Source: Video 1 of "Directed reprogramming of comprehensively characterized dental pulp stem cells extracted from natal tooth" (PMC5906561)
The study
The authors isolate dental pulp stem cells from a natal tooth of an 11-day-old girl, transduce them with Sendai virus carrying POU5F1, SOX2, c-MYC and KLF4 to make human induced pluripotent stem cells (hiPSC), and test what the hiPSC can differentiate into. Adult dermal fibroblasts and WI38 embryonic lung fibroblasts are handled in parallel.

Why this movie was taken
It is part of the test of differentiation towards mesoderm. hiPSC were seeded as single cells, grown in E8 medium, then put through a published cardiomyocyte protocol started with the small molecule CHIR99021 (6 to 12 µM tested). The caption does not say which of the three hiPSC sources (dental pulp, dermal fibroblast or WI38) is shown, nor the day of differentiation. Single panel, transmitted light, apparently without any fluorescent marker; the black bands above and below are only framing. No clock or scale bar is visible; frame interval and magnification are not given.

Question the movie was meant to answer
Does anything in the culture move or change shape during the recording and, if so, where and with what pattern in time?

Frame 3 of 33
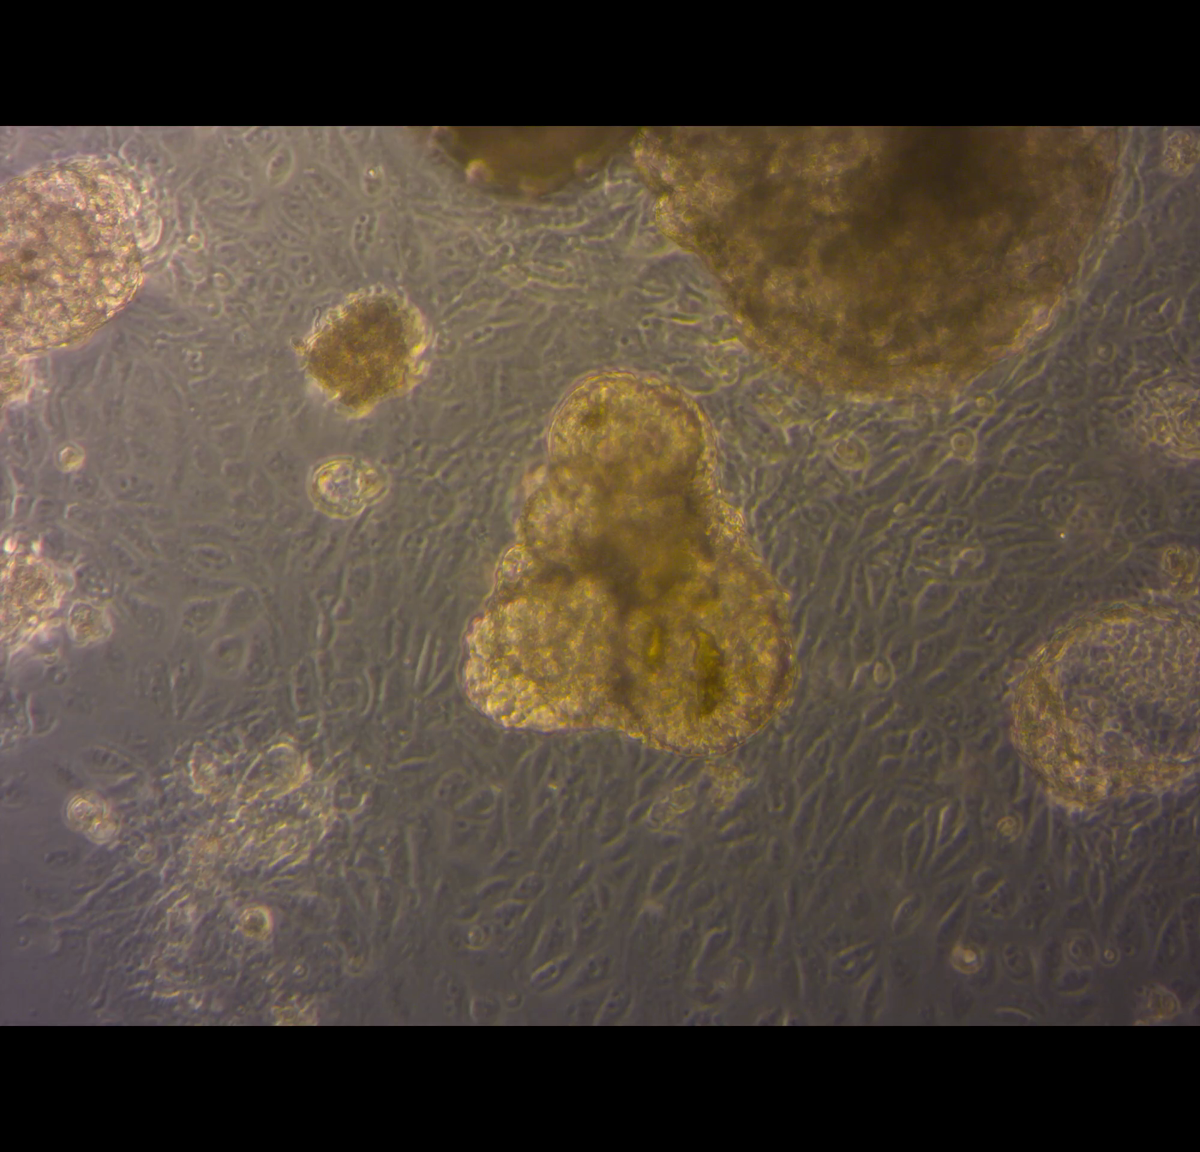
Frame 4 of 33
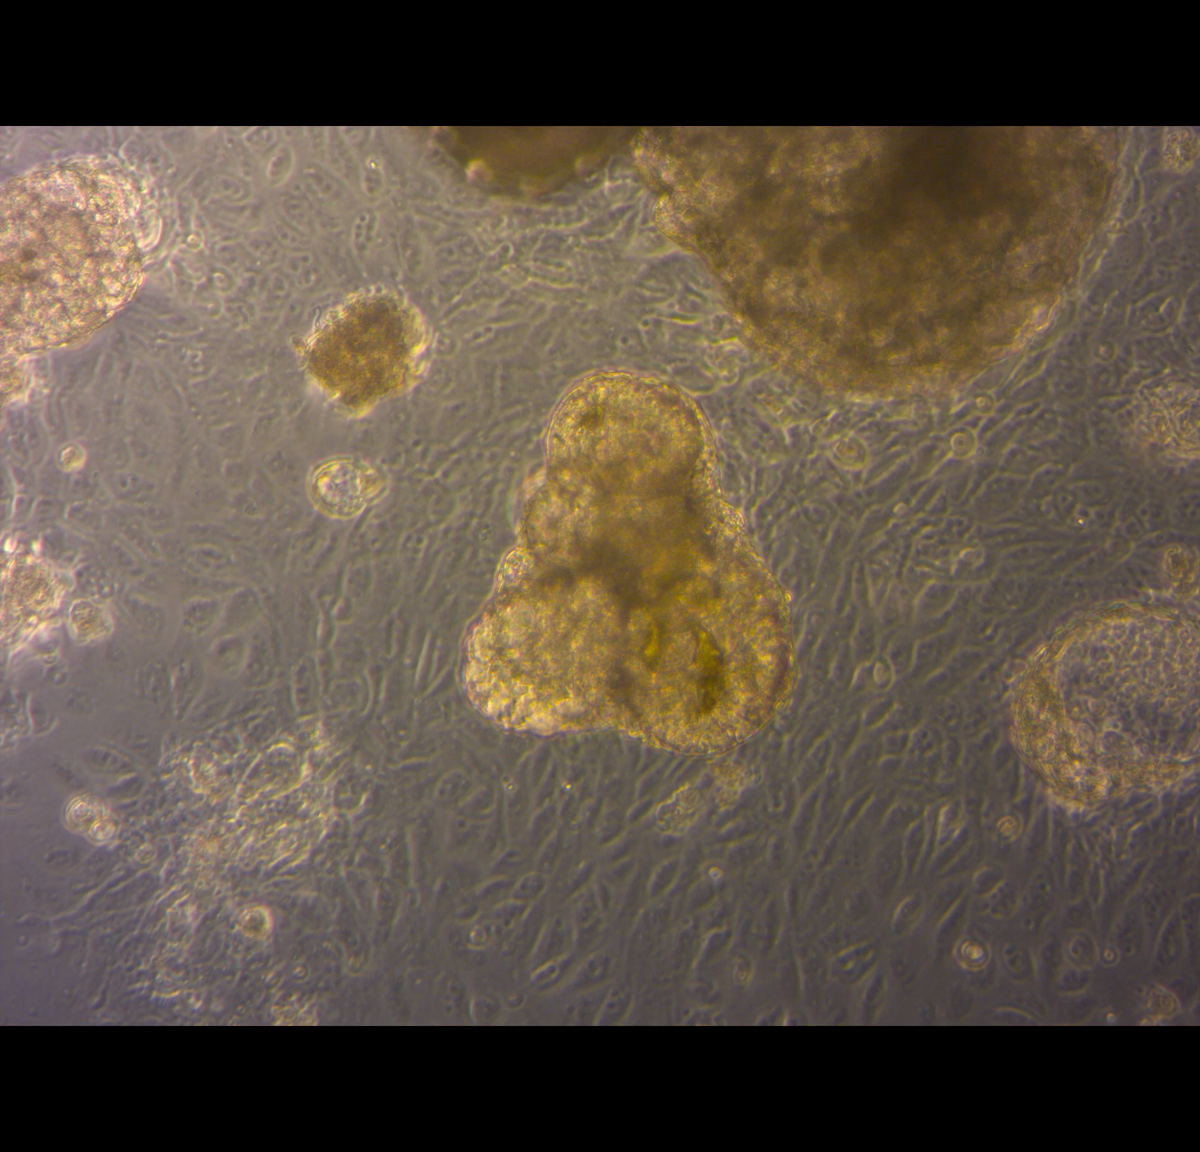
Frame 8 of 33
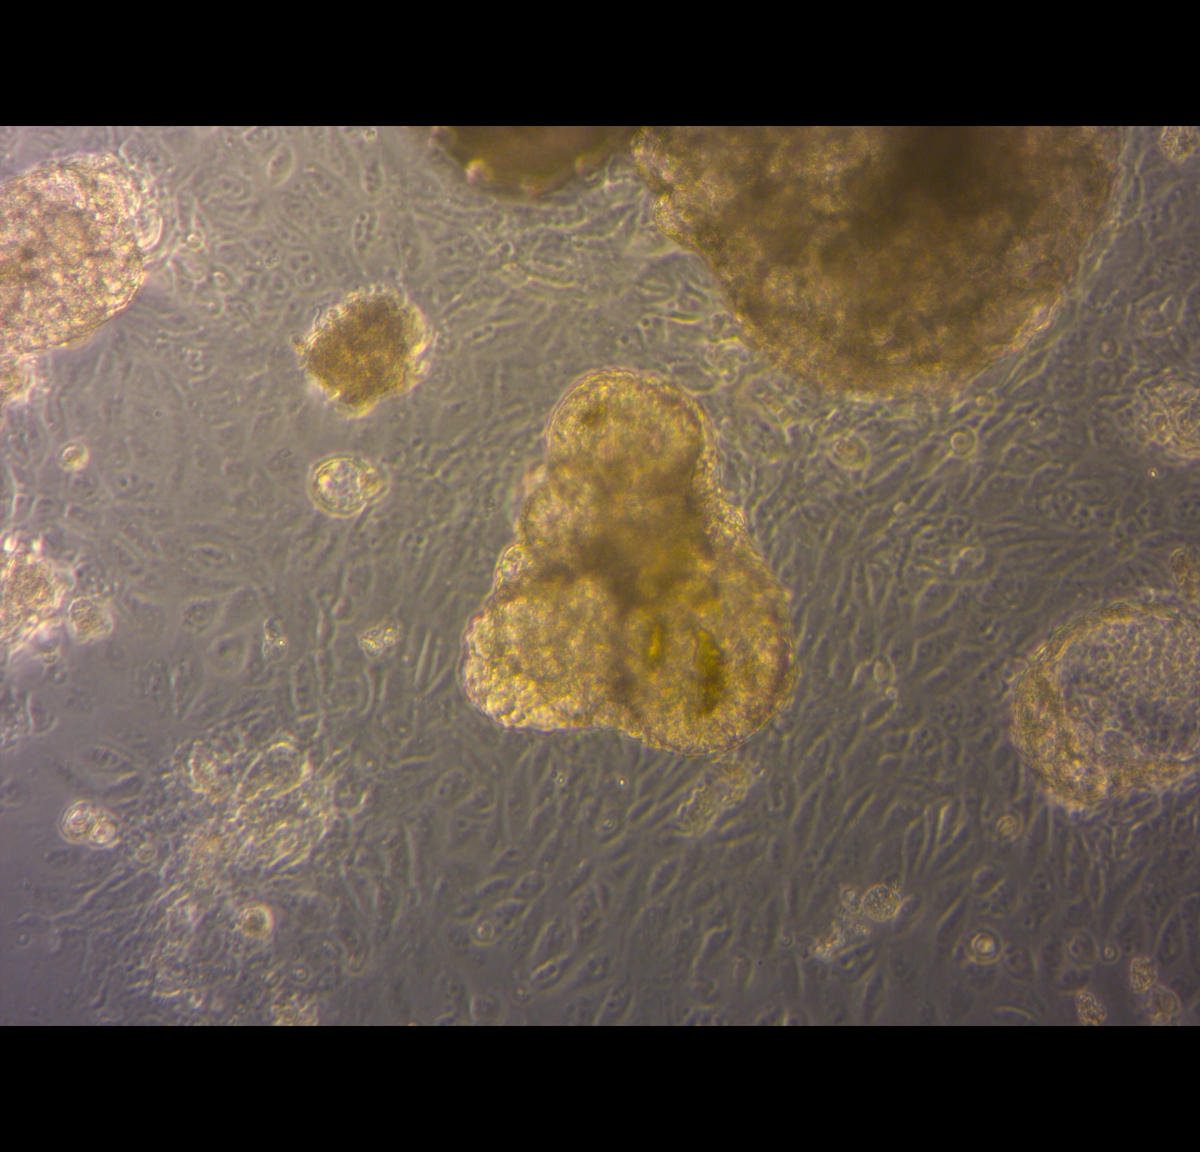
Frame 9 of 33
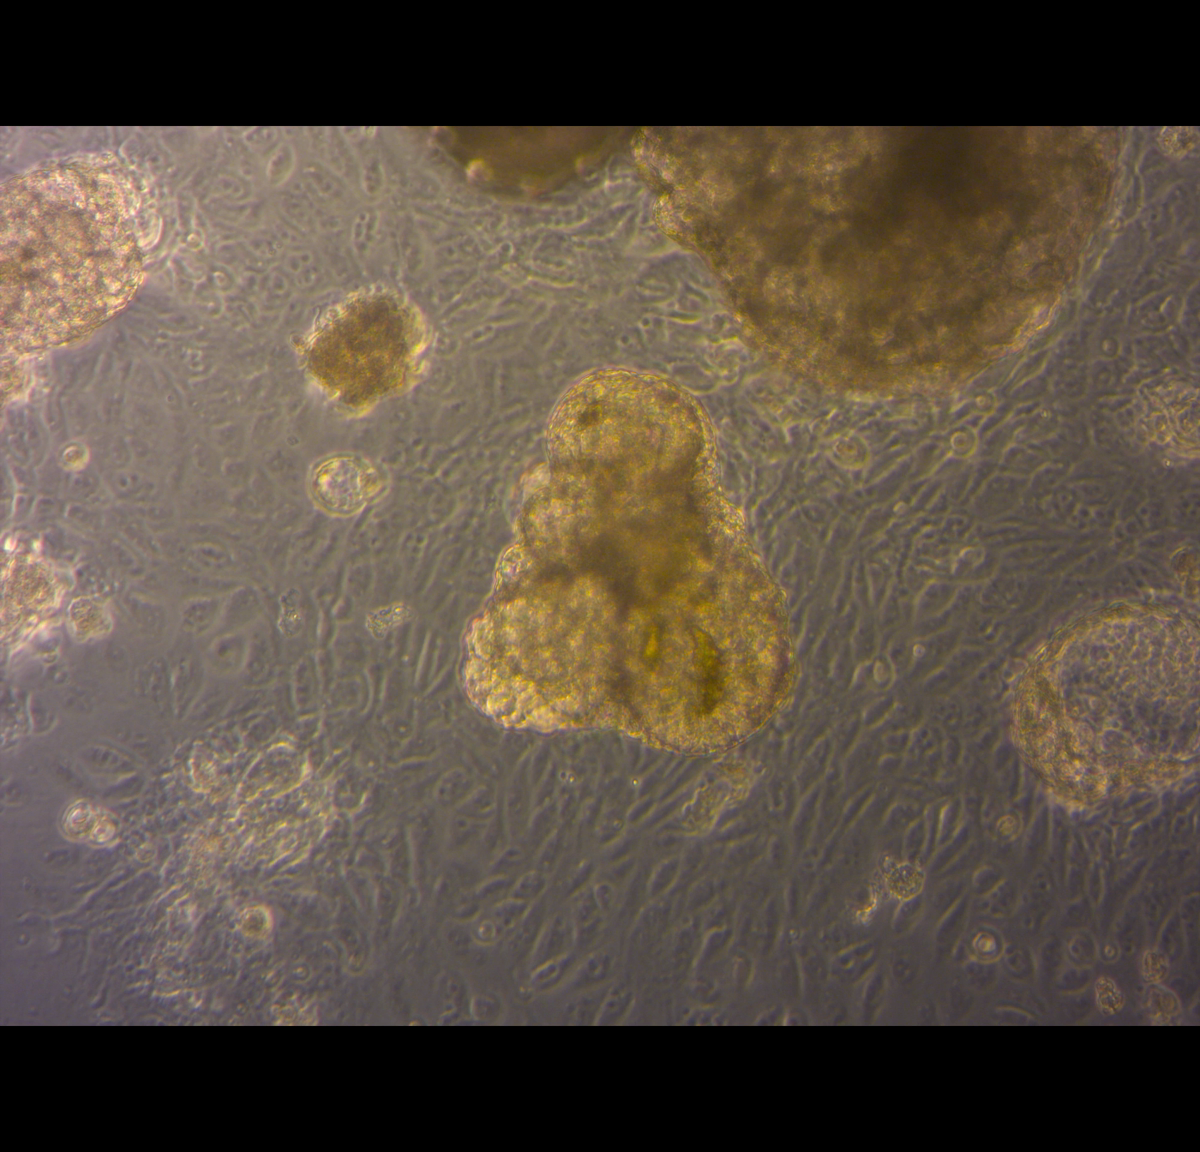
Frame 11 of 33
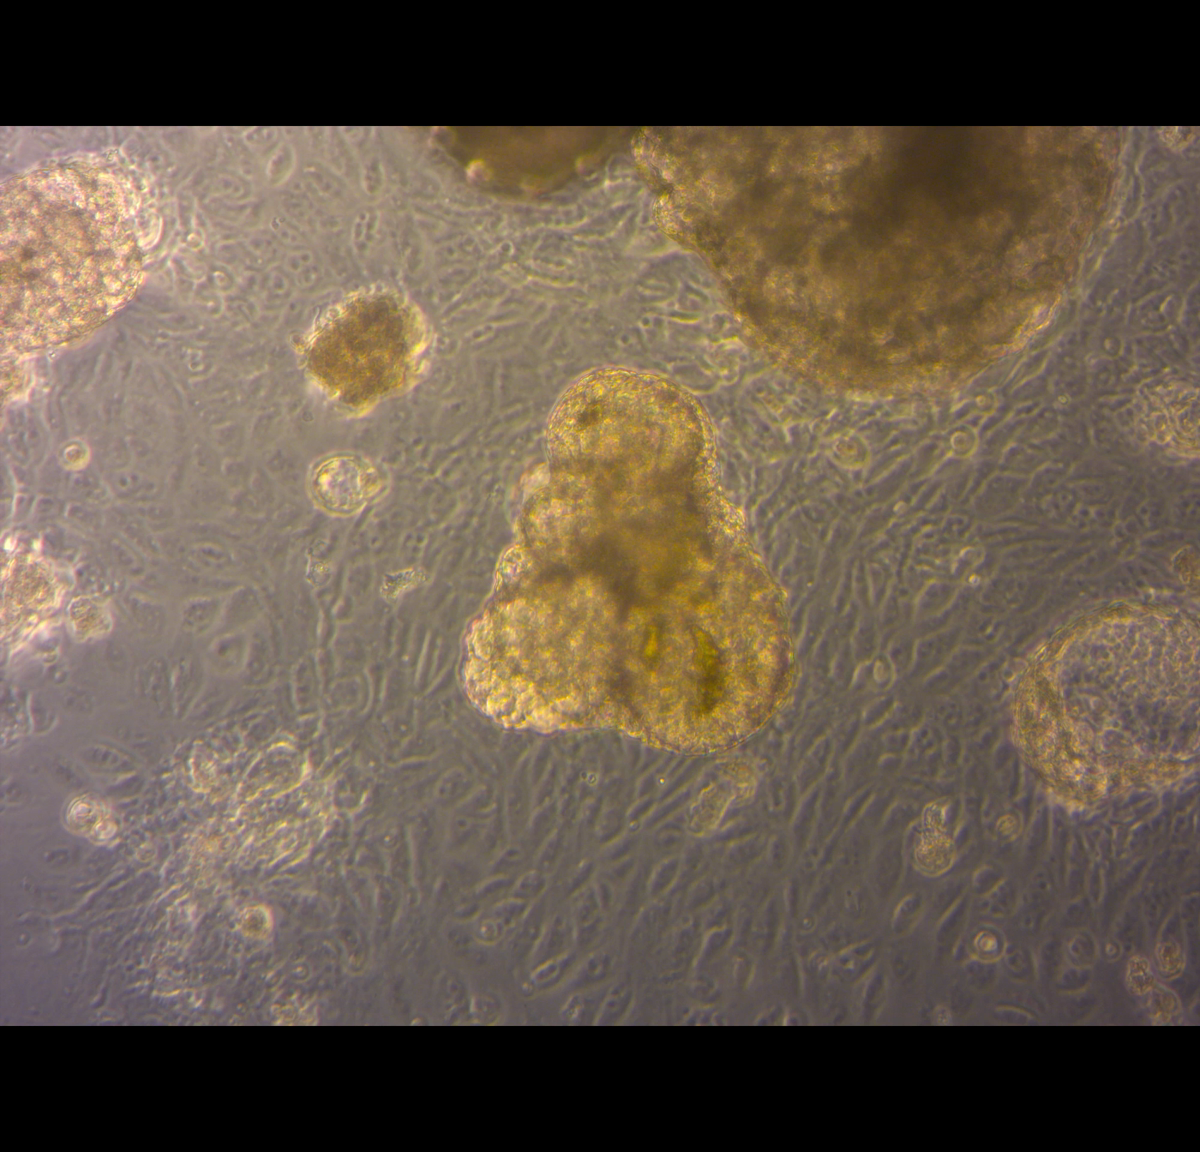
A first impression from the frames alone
One aggregate deforms and recovers repeatedly while its neighbours stay still: probable contraction. Frames show: the lobes move against one another by about 1% of the aggregate's width in six episodes (3, 8-14, 18-19, 24, 27, 31-32), and five are seen to return to nearly the same shape. The compact cluster, the thin-centred aggregate and the spindle cells do not join in. Loose cells slow down late in the movie, yet the movement in 24 and 32 is not smaller. Established: coupled contractile cells shorten and relax along fixed paths. Inference: active contraction explains this better than flow, drift or rigid rocking. Cardiac identity is not shown, because smooth or skeletal muscle-like cells could also do this.

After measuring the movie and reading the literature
One stem-cell clump beats; its neighbours do not
One clump of cells made from human stem cells repeatedly twitches and relaxes while the clumps around it stay almost still, which is the beating the authors filmed and reported as evidence of heart muscle cells.

The tests that would prove cause, namely myosin or calcium block, calcium imaging and cardiac stains, cannot be run on a movie. What can be checked supports the first reader: the movement is real and is best read as contraction, and the authors already report it.

Of five aggregates tracked in Video 1, one deforms. It leaves rest in six of six claimed episodes and is seen to return in five. Its patches move a median of 1.72 px in deformed frames against 0.17 px at rest, with 16 of 17 deformed frames above every rest frame, or 17 of 17 with a different reference. The tracker recovers a known shift to 0.01 px in the median. The pattern repeats from episode to episode inside the aggregate and not outside it, and stretch plus rotation explains at most half. Flow, drift and flicker are poor explanations; out-of-plane rocking is unlikely rather than excluded.

Two results temper this. The neighbours are not perfectly still: the adjacent cell layer exceeds its rest maximum in 6 to 11 of 17 frames, though by medians near 0.2 px. And the aggregate does not follow one path: in five frames the lower-left lobe is displaced most, in the others the top lobe. I first read this as the lower-left lobe leading. Counting steps, 6 of 11 agree and 5 go the other way, so I withdraw the order and keep only the asynchrony.

Both other movies beat. In Video 3 the tip jumps up to 9.9 px while three neighbours stay at zero in 30 of 30 frames; Video 2 also pulses, with a weaker control. Strokes smear within exposures in Video 3 and in Video 1's top lobe in four frames. Movement is therefore fast for this frame rate, and six episodes need not be six beats. Frames 8-14 may be several beats or one held contraction; simulations make the several-beat reading uncommon, at 0-16%, and the plateau frames are sharp. Rhythm and rate cannot be settled without a frame interval.

The paper states that beating cell clusters confirmed cardiomyocytes and cites these videos. No cardiac marker or motion measurement was found, no main figure is captioned for this arm, and the supplementary PDF could not be opened. Out-of-step regional contraction in hiPSC-cardiomyocyte sheets is published. What remains new is a set of numbers for one clump, so interest is low.

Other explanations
(1) Medium flow or vibration, about 1%: 4 of 4 other aggregates do not share the motion. (2) Drift, focus or lamp flicker, under 1%: drift smooth and subtracted; brightness r = 0.09; neighbours keep their sharpness. (3) Passive 3D rocking of a loose clump, about 2%: parallax could give a non-affine field, but it needs a driver acting on this clump alone. (4) Smooth- or skeletal-muscle-like contraction, about 6%: not excluded by motion; protocol and fast strokes disfavour smooth muscle (inference). (5) A truly held contraction in frames 8-14 rather than several undersampled beats, about 35%: not excluded, raised because the simulation makes the observed run uncommon and the plateau frames are sharp.

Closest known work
PMC5906561 (source, opened): same movie, beating reported, no quantification. PMC7511828 (opened, passages): hiPSC-cardiomyocyte sheets under spontaneous activity contract from multiple sites and relax from elsewhere; same: regions out of step; differs: monolayers, with electrical recording. PMC3984432 (opened, passages): displacement fields of single beating hiPSC cardiomyocytes at 30-50 frames per second; same kind of measurement, adequate frame rate. PMC8178324 (opened, passages): hES clusters with mean beat intervals of 0.75-3.9 s and measured variability; no lobe motion in the passages read. PMC6365514 (not opened): reprogrammed deciduous-tooth pulp cells. Left as new: only the numbers for this one clump.

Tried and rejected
Withdrawn: 'the lower-left lobe leads each beat', because only 6 of 11 steps agree. Rejected: flicker, drift and global shake; simple squeeze or planar rotation (affine R2 0.10-0.50). Inconclusive: a regular beat sampled at even intervals leaves 5 of 33 frames misplaced; synthetic regular beats 0-1, irregular ones up to 7, shuffled frames 4-7, so the data cannot separate irregular beats from uneven sampling. Beat rate not estimated: no frame interval. Tool faults: first script failed; the -0.995 split-half value is a PCA sign flip; Video 2's 'node lowleft' y track is pinned by the frame edge and its 'bg top' box is disturbed, so both were replaced by patch grids.

